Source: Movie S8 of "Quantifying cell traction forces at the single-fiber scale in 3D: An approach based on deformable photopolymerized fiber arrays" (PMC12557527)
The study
The authors print arrays of thin suspended hydrogel fibers by two-photon polymerization, seed cells on them, image in 3D over time, and compute forces from how far each fiber bends from the straight line between its anchored ends.

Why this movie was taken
It is one of a set with different cell types and fiber stiffnesses. Here a NIH/3T3 mouse fibroblast (Lifeact-GFP line) is on two orthogonal layers of fibronectin-coated fibers, 80 µm long, 10 µm lateral spacing, high exposure (800 µs, 17.6 nN/µm, the stiffest condition). These are reconstructions, not raw images: green is the segmented cell. Left half, fiber deflection (colour scale 0 to 3 µm); right half, force density (0 to 5.25 nN/µm). Each half has a small flat projection at the outer edge, a large tilted view and a side view below. Bottom: contractility (summed force, nN) against time in hours. Forces are computed only where cell and fibers intersect; forces along the fiber axis are not measured. Deflection resolution is about 0.3 µm in x-y and 1 µm in z. Total duration 15 h.

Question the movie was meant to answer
How do the cell's shape, the fiber deflections and the computed forces vary in space and time on stiff fibers?

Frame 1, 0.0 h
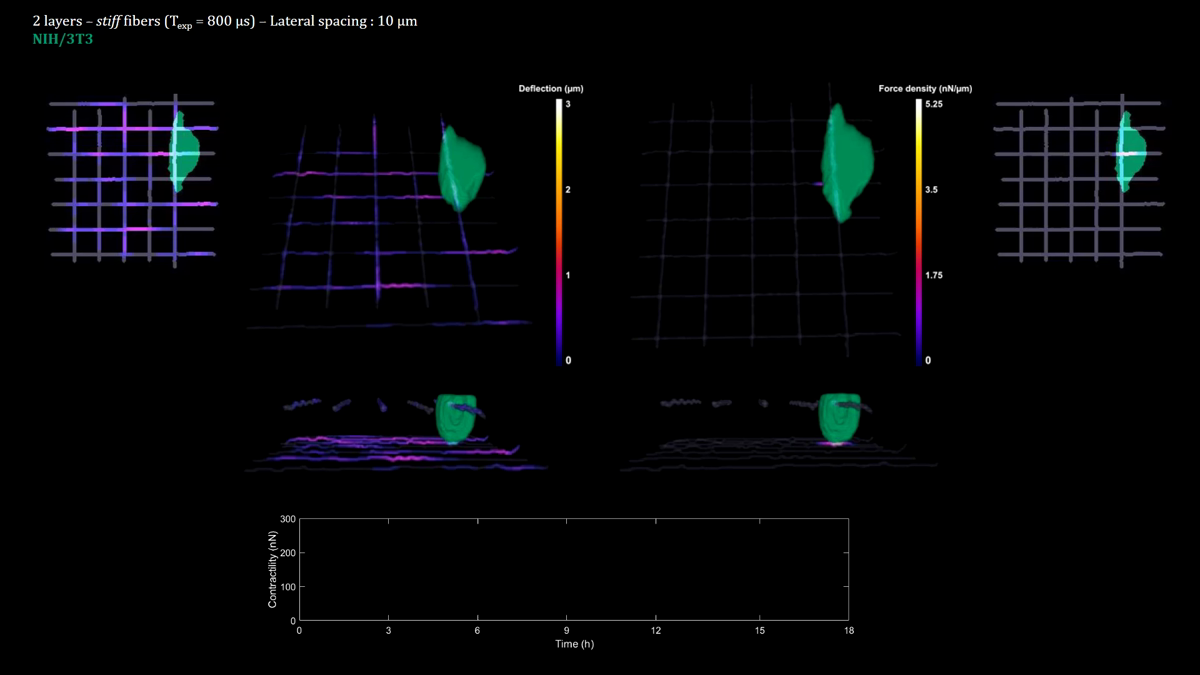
An NIH/3T3 fibroblast is gripping a suspended scaffold whose elastic fibers act as force gauges. On fibronectin, a fibroblast normally binds through integrins, mainly α5β1, gathers them into adhesions and couples these to actin bundles that myosin II shortens. Lifeact labels that actin, but here it serves only to outline the cell. Sideways or vertical pull bends a fiber anchored at both ends, and its bending gives the force. The experiment asks how the cell organizes this pull over hours when the fibers barely yield.

At the start, the fibroblast is compact and roughly 30 µm long, aligned with one upper-layer fiber near the edge of the array. Its body bulges to one side and reaches down to the orthogonal layer, so it already bridges both. Measured force is concentrated where the cell's underside meets one lower fiber, with force density around 2 nN/µm, near the middle of the scale, suggesting a local, moderately loaded adhesion; it looks brighter only because the cell outline is overlaid on the fiber. Any pull along the upper fiber it follows would be missed, so weak signal there does not mean weak contraction. Fibers far from the cell also show deflections up to about 1 µm, probably pre-existing bends or measurement error, so deflection alone is not evidence of traction. The contractility trace is still empty.

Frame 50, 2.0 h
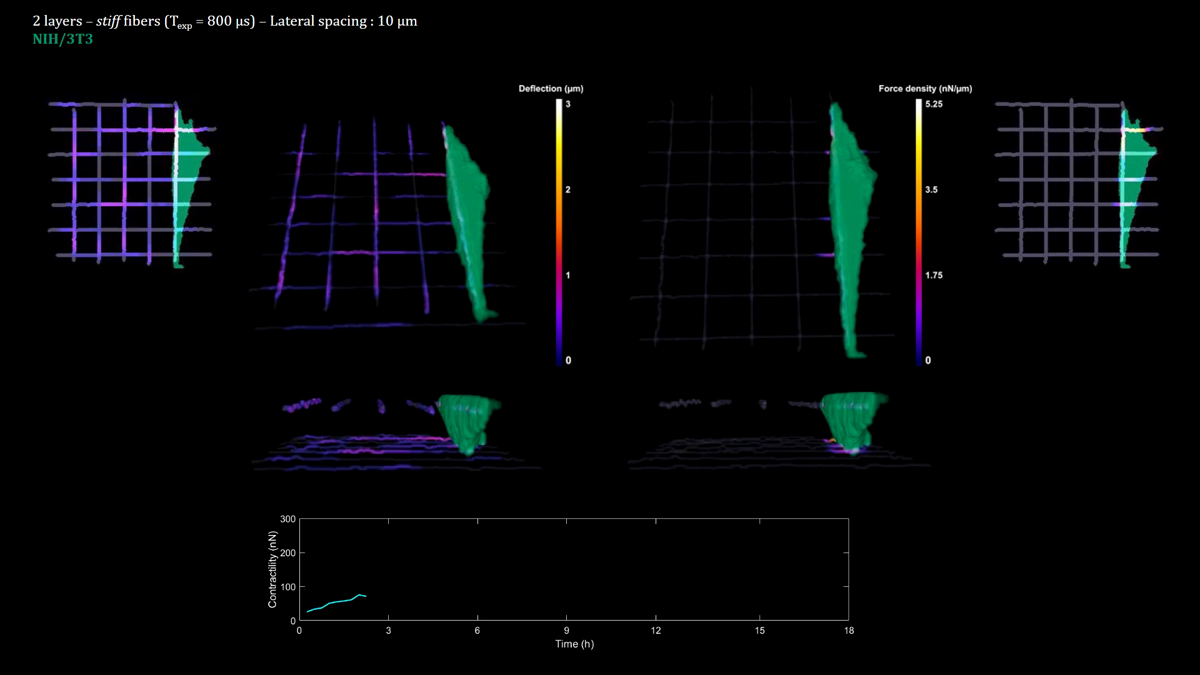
The fibroblast is spreading along its upper-layer fiber, roughly doubling in length from about 30 to just over 60 µm. It extends fastest between about 0.3 and 1.0 h, gaining close to 10 µm every 15 minutes as a narrow process runs along the fiber while the bulky body lags behind, then stops lengthening as its ends near the limits of the mapped fiber. This fits contact guidance: actin polymerization probably drives the tip forward while new integrin adhesions hold it to the fibronectin.

As it lengthens, the cell bridges more orthogonal fibers and spreads its pull. Force once concentrated on one lower fiber now appears on several, with a strong site on the upper fiber near one cell end. Measured contractility rises from about 25 to 70–75 nN, and keeps rising after the length has levelled off, so added contacts and greater myosin tension may both contribute, though more intersections also expose more force to measurement. A short side protrusion along a lower fiber appears at 1.0 h, persists to 1.5 h and is gone by 1.8 h, suggesting it failed to stabilize.

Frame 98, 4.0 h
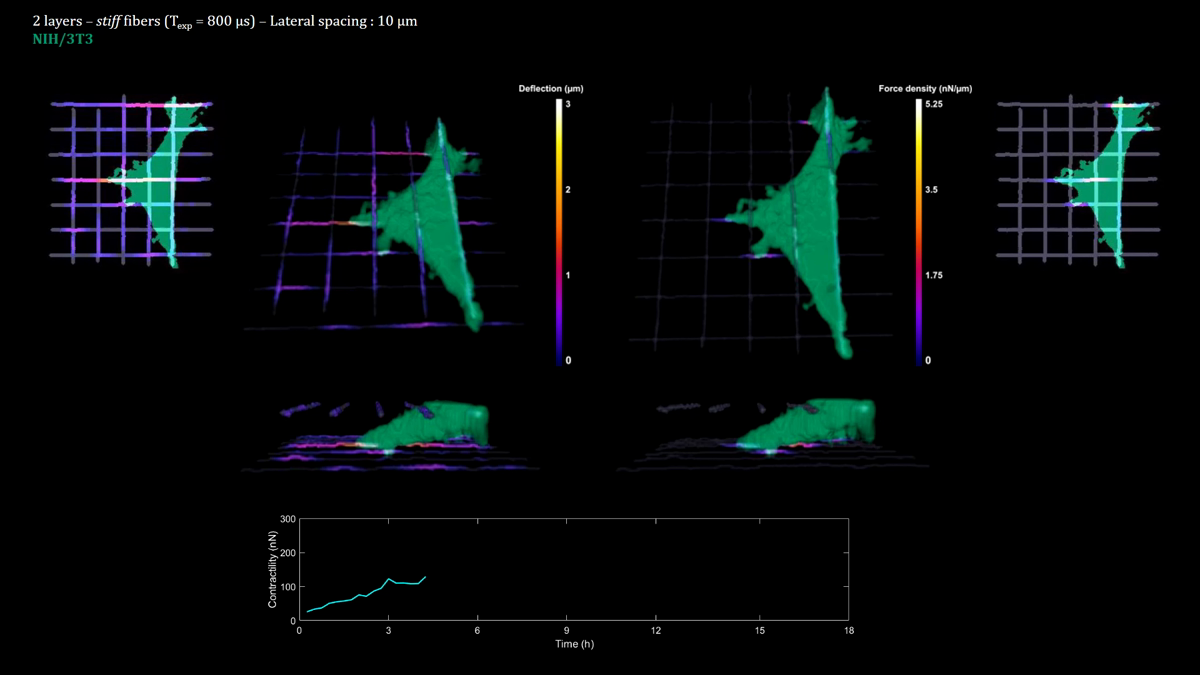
The fibroblast stops being a spindle and spreads sideways into the array, using the lower, orthogonal fibers as tracks. Its long axis stays near 65 µm, but its overall width more than doubles, from about 15 to about 35 µm. Small loaded contacts on lower fibers at 2.5 h precede two protrusions at 2.8 h, as the body moves inward and engages a second upper fiber by 3.0–3.3 h. The protrusions shorten at 3.3 h, then one advances again and broadens into a ragged-edged lobe, probably actin-driven and held by new integrin adhesions.

The lobe slopes down to the lower layer, where its leading fiber bends by at least 1.5 µm at the lobe's tip. Since pull along that fiber is unmeasured, this bending means sideways or vertical load, probably including upward tension between the layers. Contractility climbs to about 120 nN as the protrusions form, stays near 110 nN through the retraction and regrowth, then reaches about 130 nN. Force thus roughly follows lateral engagement, though added intersections also contribute.

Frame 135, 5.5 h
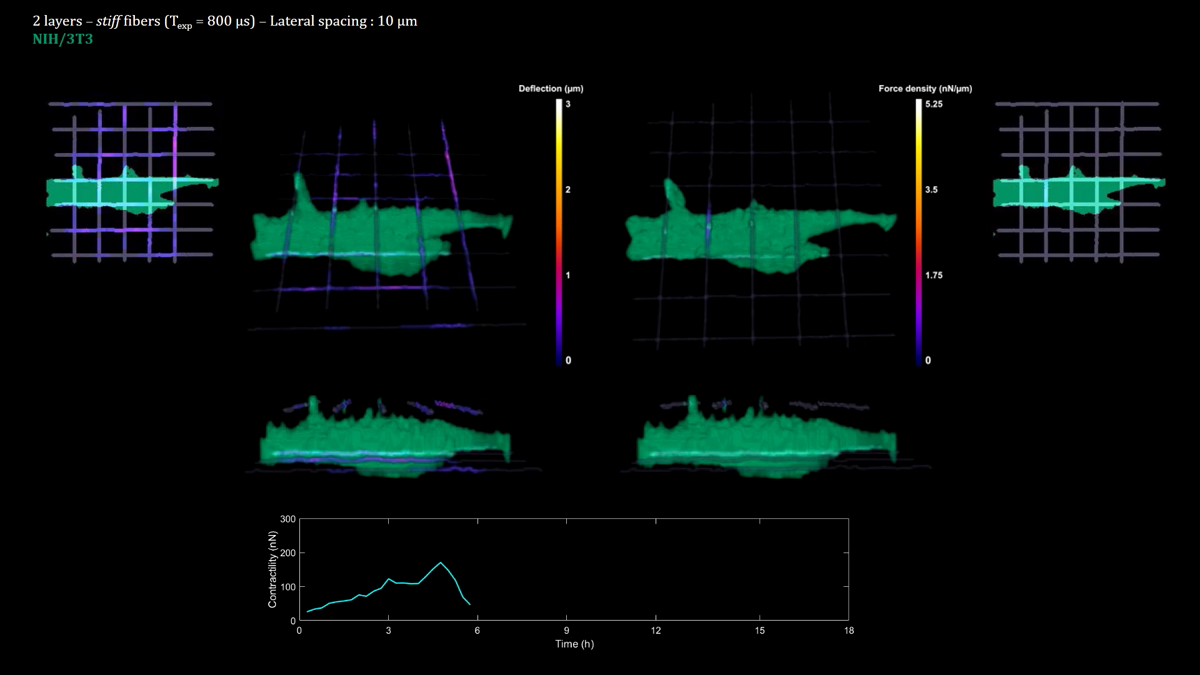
The fibroblast turns its long axis by about 90°, trading the upper edge fiber for the orthogonal lower layer. By 4.3 h its lobe has become a long process along the lower fibers while one old end has withdrawn by about 20 µm; the other stays on the edge fiber as a tail. At 4.5 h contractility peaks at about 170 nN (drawn at 4.75 h on the plot): the lower fiber under the arm is bent along most of its length, and the edge fiber bows toward the arm to near the top of the scale, as expected if the cell is pulled between arm and tail. The lower fiber relaxes first, by 4.8–5.0 h, and contractility falls to about 120 nN while the edge fiber is still strongly bent. Only then does the tail shorten sharply, between 5.0 and 5.3 h, and the edge fiber springs most of the way back. This fits adhesions giving way one after another under tension, though active disassembly could do the same.

By 5.5 h the cell spans the array along two lower fibers, and contractility is below 50 nN. The recoil shows real unloading, but the cell's main pull now probably runs along its supporting fibers, unmeasured, so myosin need not have relaxed.

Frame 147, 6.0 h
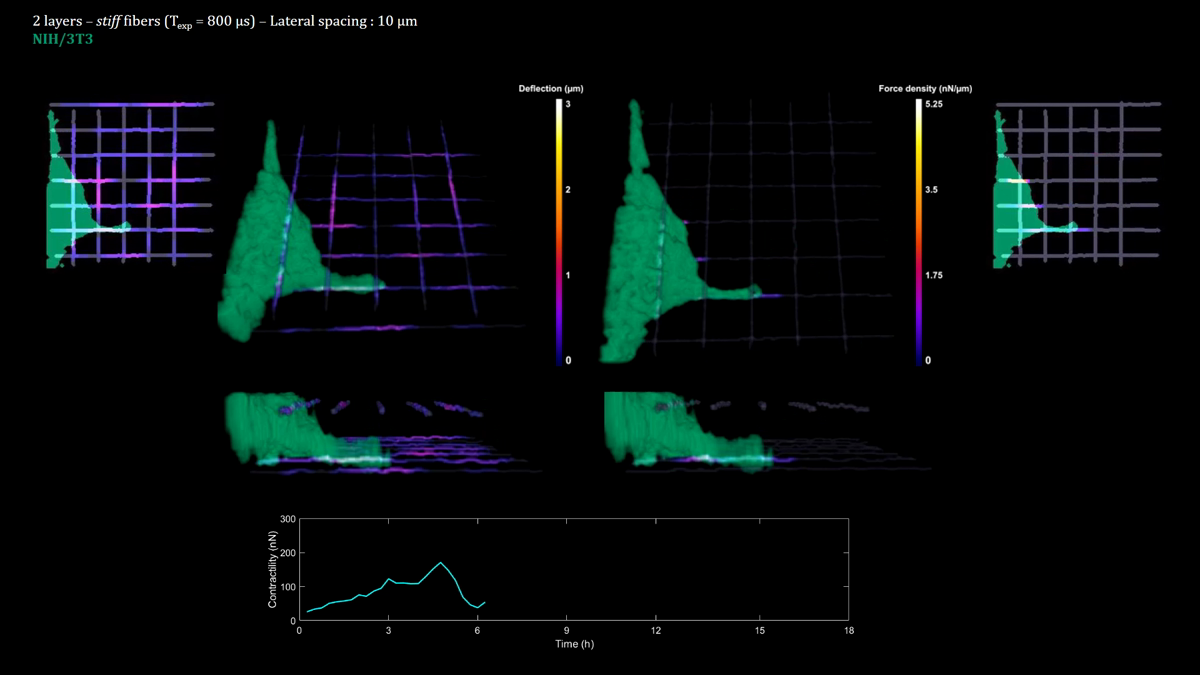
The fibroblast abandons its stretch along the lower fibers and gathers at the side of the array opposite the old edge fiber, probably by releasing the far adhesions and contracting toward those that hold. The far end retreats by more than 30 µm by 5.8 h, while the near side broadens across both layers. By 6.0 h the cell is elongated over 60 µm across the lower fibers and parallel to the upper ones, with a thin process out along a lower fiber next to its former pair. That process is probably a new protrusion, though a shifted remnant is possible; a reshaping this fast could even involve another cell entering.

Measured load is highest where the body's inner edge meets one lower fiber, weaker on the next, and weaker still at the base of the thin process, so the new process is not yet the main grip. Contractility bottoms near 40 nN, then recovers to about 50 nN, consistent with fresh grip. The cell reaches the boundary of the mapped volume, perhaps onto the anchoring support, so the low total may miss real tension.

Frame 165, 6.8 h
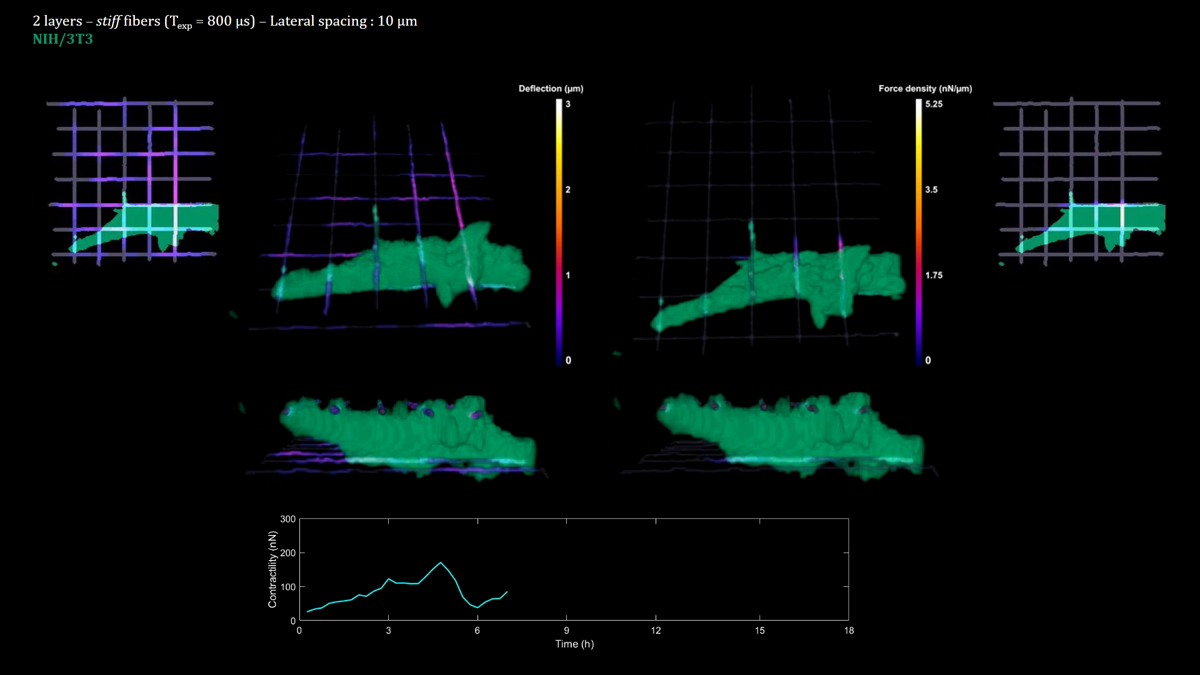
The fibroblast crosses back over the array toward its original edge fiber, pushing out a front first and pulling its body after it. The thin process seen at 6.0 h proves to be a true leading protrusion: by 6.3 h it has broadened and forked onto two lower fibers, bending one of them by about 2 µm. By 6.5 h it reaches the far upper fiber, having advanced nearly 30 µm in half an hour. The rear then gives way, and by 6.8 h the bulk lies at the far side, trailing a narrow tail still held on the upper layer. This sequence suggests actin-driven extension, new integrin grip, then myosin-powered rear release.

Load moves with the cell: the highest force density is now where the cell crosses the far upper fiber, although that stiff fiber yields by only a little over 1 µm. Contractility recovers from about 50 to 85 nN, mostly in the last step, as the cell spans both layers again. A single returning cell fits best, although exchange beyond the mapped boundary cannot be excluded.

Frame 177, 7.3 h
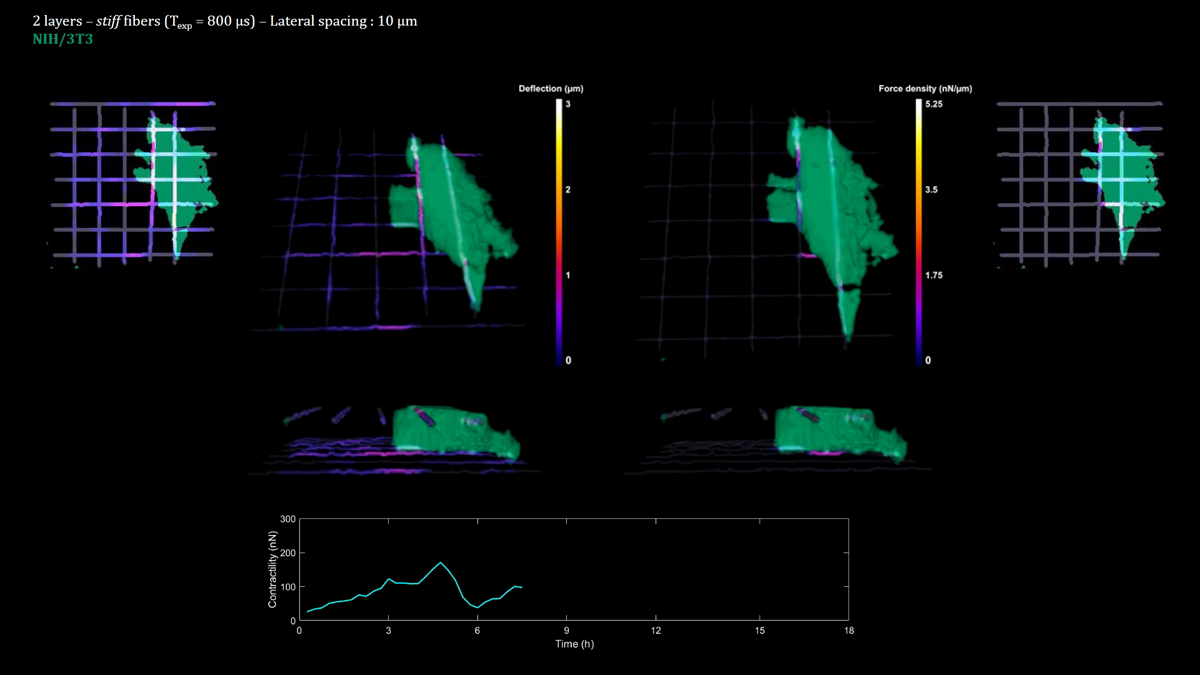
The fibroblast turns its long axis again by about 90°, letting go of the inner array and realigning with the two outermost upper fibers. By 7.0 h its tail has withdrawn from the inner upper fibers while a broad front has advanced more than 20 µm along the outer pair. The front then slows, adding roughly 10 µm by 7.3 h, when the cell is nearly 60 µm long and two blunt protrusions have grown inward over lower fibers. Actin-driven extension along new adhesions, coupled with detachment of the tail, would explain this.

The cell now stretches between two parallel upper fibers while still reaching the lower layer. Near the advancing front, the inner fiber of the pair bends beyond 2 µm at 7.0 h and partly recoils by 7.3 h, suggesting a transiently loaded adhesion. Contractility nevertheless only levels off near 100 nN, as loading on other contacts, including a lower fiber, probably compensates. Pull along the cell's new axis remains largely unmeasured.

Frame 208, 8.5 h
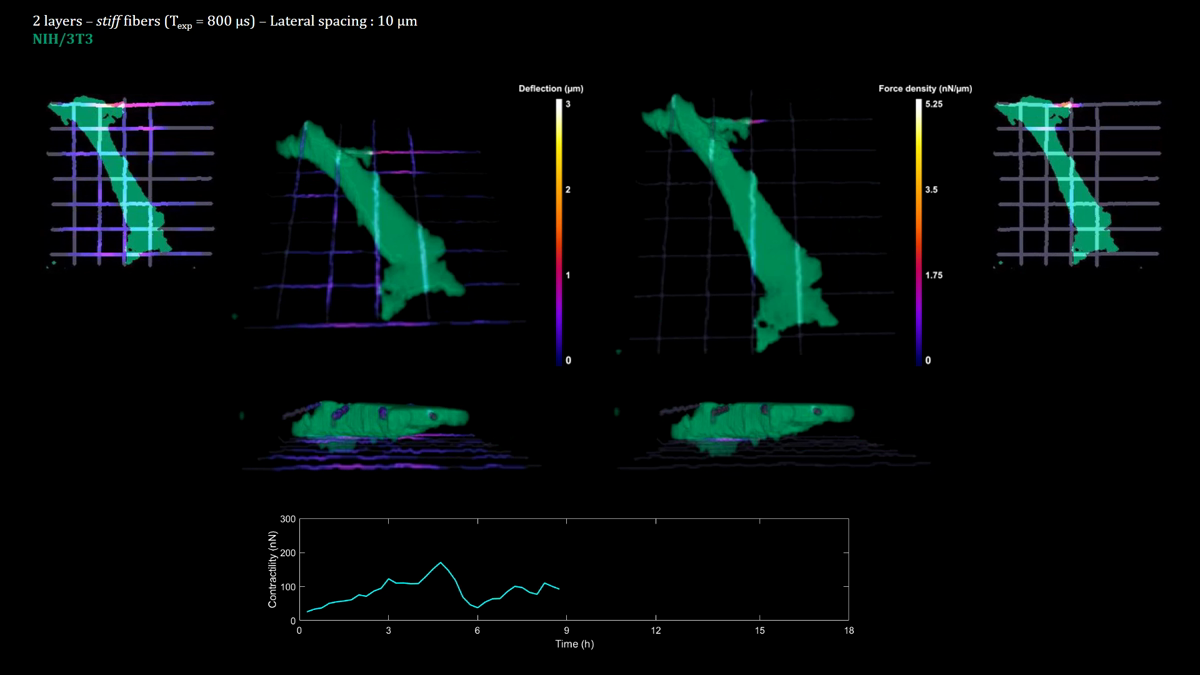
The fibroblast completes its run along the outer fibers by releasing its rear, gathers at the end it was heading for, then sends out a new front back across the array. By 7.5 h its leading end has reached the limit of the mapped fibers and the old rear, a tip on the outermost fiber, has withdrawn by roughly 25 µm. By 7.8 h the cell spreads inward across the end lower fibers, and a thin process starts along an inner upper fiber. That process lengthens and loads the fiber strongly at 8.0 h, then broadens between two fibers by 8.3 h. By 8.5 h the outer arms have withdrawn, leaving a narrow diagonal cell more than 70 µm long that spans most of the array. Actin-driven protrusion, adhesion on the loaded fiber and rear release probably drive this repolarization.

Contractility falls from about 100 to about 80 nN during the gathering, rises to nearly 110 nN as the process engages, then eases to roughly 90 nN. The cell now lies mostly in the upper layer, with a small extension downward. Strong load remains beside a short side arm on an end lower fiber, suggesting a few anchored contacts carry much of the measured force.

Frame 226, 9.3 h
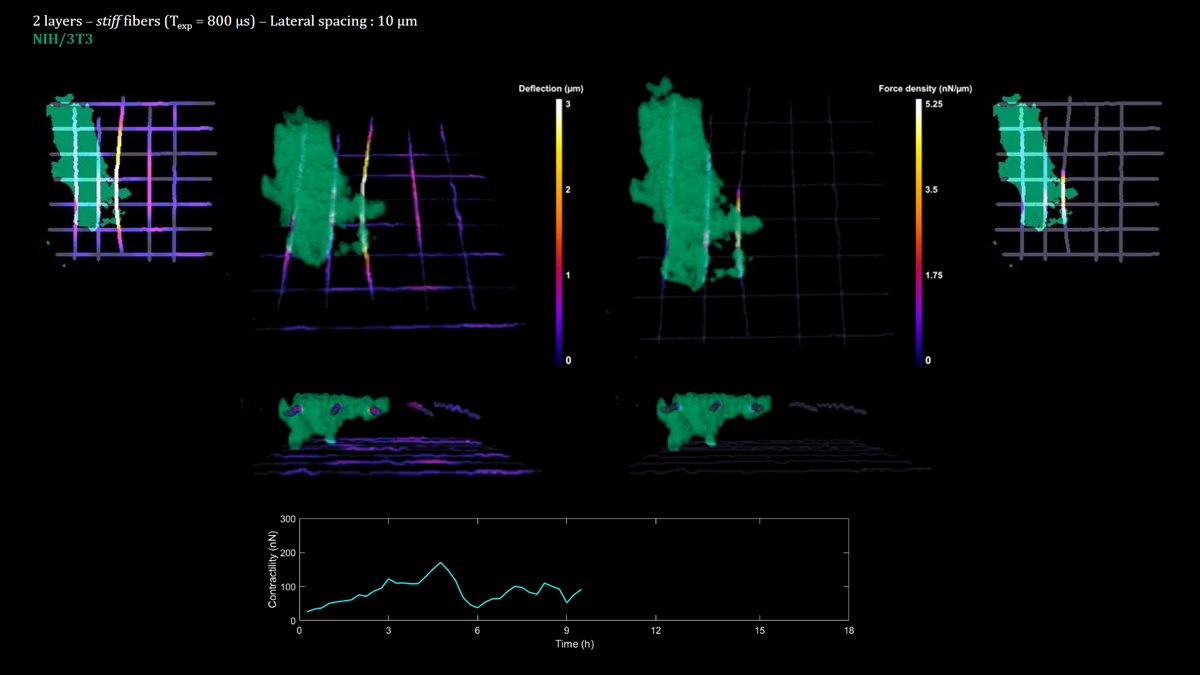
The fibroblast abandons its diagonal span, gathers at one corner of the array, then re-extends along the upper fibers. By 8.8 h its far end has shortened by nearly 20 µm and its body reaches down more to the lower layer. By 9.0 h it has pulled back more than 20 µm further, while sending a thin process along one lower fiber and a short arm along an upper one. By 9.3 h the lower process is gone and the cell lies about 50 µm along two upper fibers. Adhesion release and myosin-driven retraction probably precede new protrusion on the arm's side, though regrowth this fast may include cell body returning from beyond the mapped boundary.

Contractility drops from about 90 to 50 nN at 8.8 h and then recovers to about 90 nN; the edge upper fiber is barely traced at the low point, so part of that dip may be lost measurement. Two side extensions grip a third upper fiber, which bows toward the cell by nearly 3 µm with high force density, so a few small peripheral contacts pull it inward strongly. The next fiber also bends without visible contact, so that deflection is not counted as traction.

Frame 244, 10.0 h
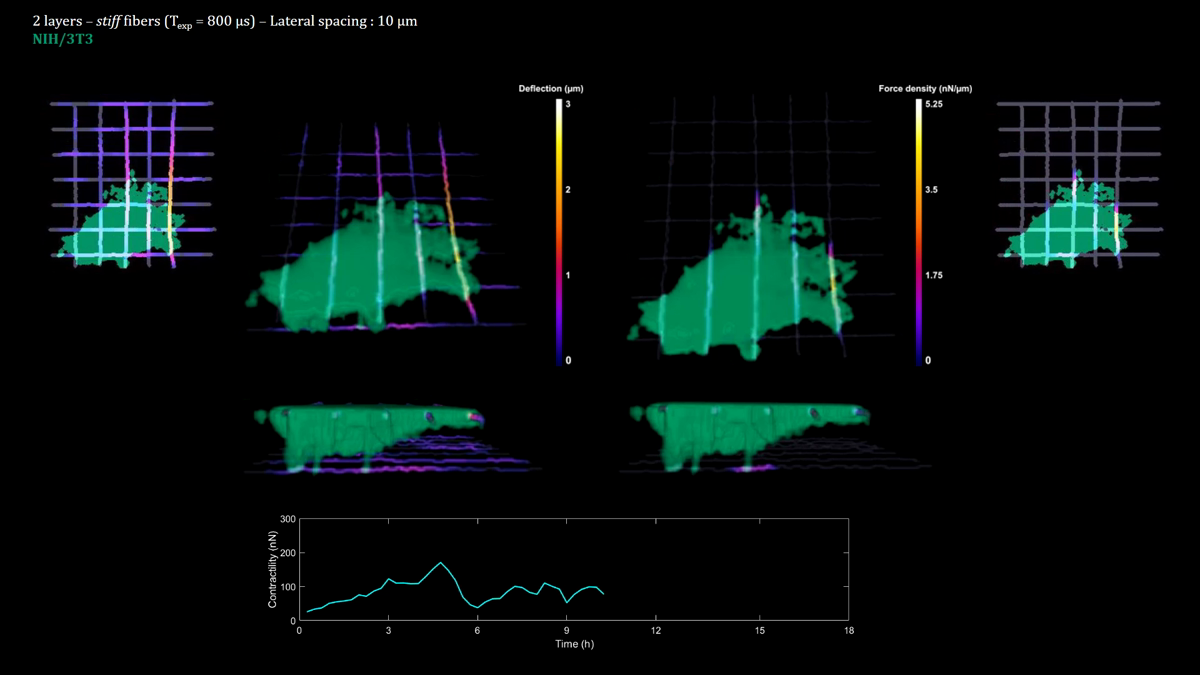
The fibroblast again turns its long axis across the upper fibers, widening its front before releasing its old end. At 9.5 h it narrows into a process along the second upper fiber. By 9.8 h it has fanned into a triangular sheet that spans three fibers and sends slender arms to a fourth. By 10.0 h the thin arm at the old end is gone, that side has pulled back by about 30 µm or more, and the cell reaches all five. Actin-driven spreading, with new adhesions on each fiber, probably precedes myosin-assisted rear release.

High load passes to the newest contacts: the third fiber, bent nearly 3 µm at 9.3 h, largely recoils once the body covers it, and the fifth now bends beyond 2 µm. The front bridges fibers as a thin, perforated sheet, though faint membrane could be missed, while feet under the bulkier rear touch lower fibers. Contractility reaches about 100 nN, then falls to 80 nN as the rear withdraws, so covering more fibers does not guarantee more force.

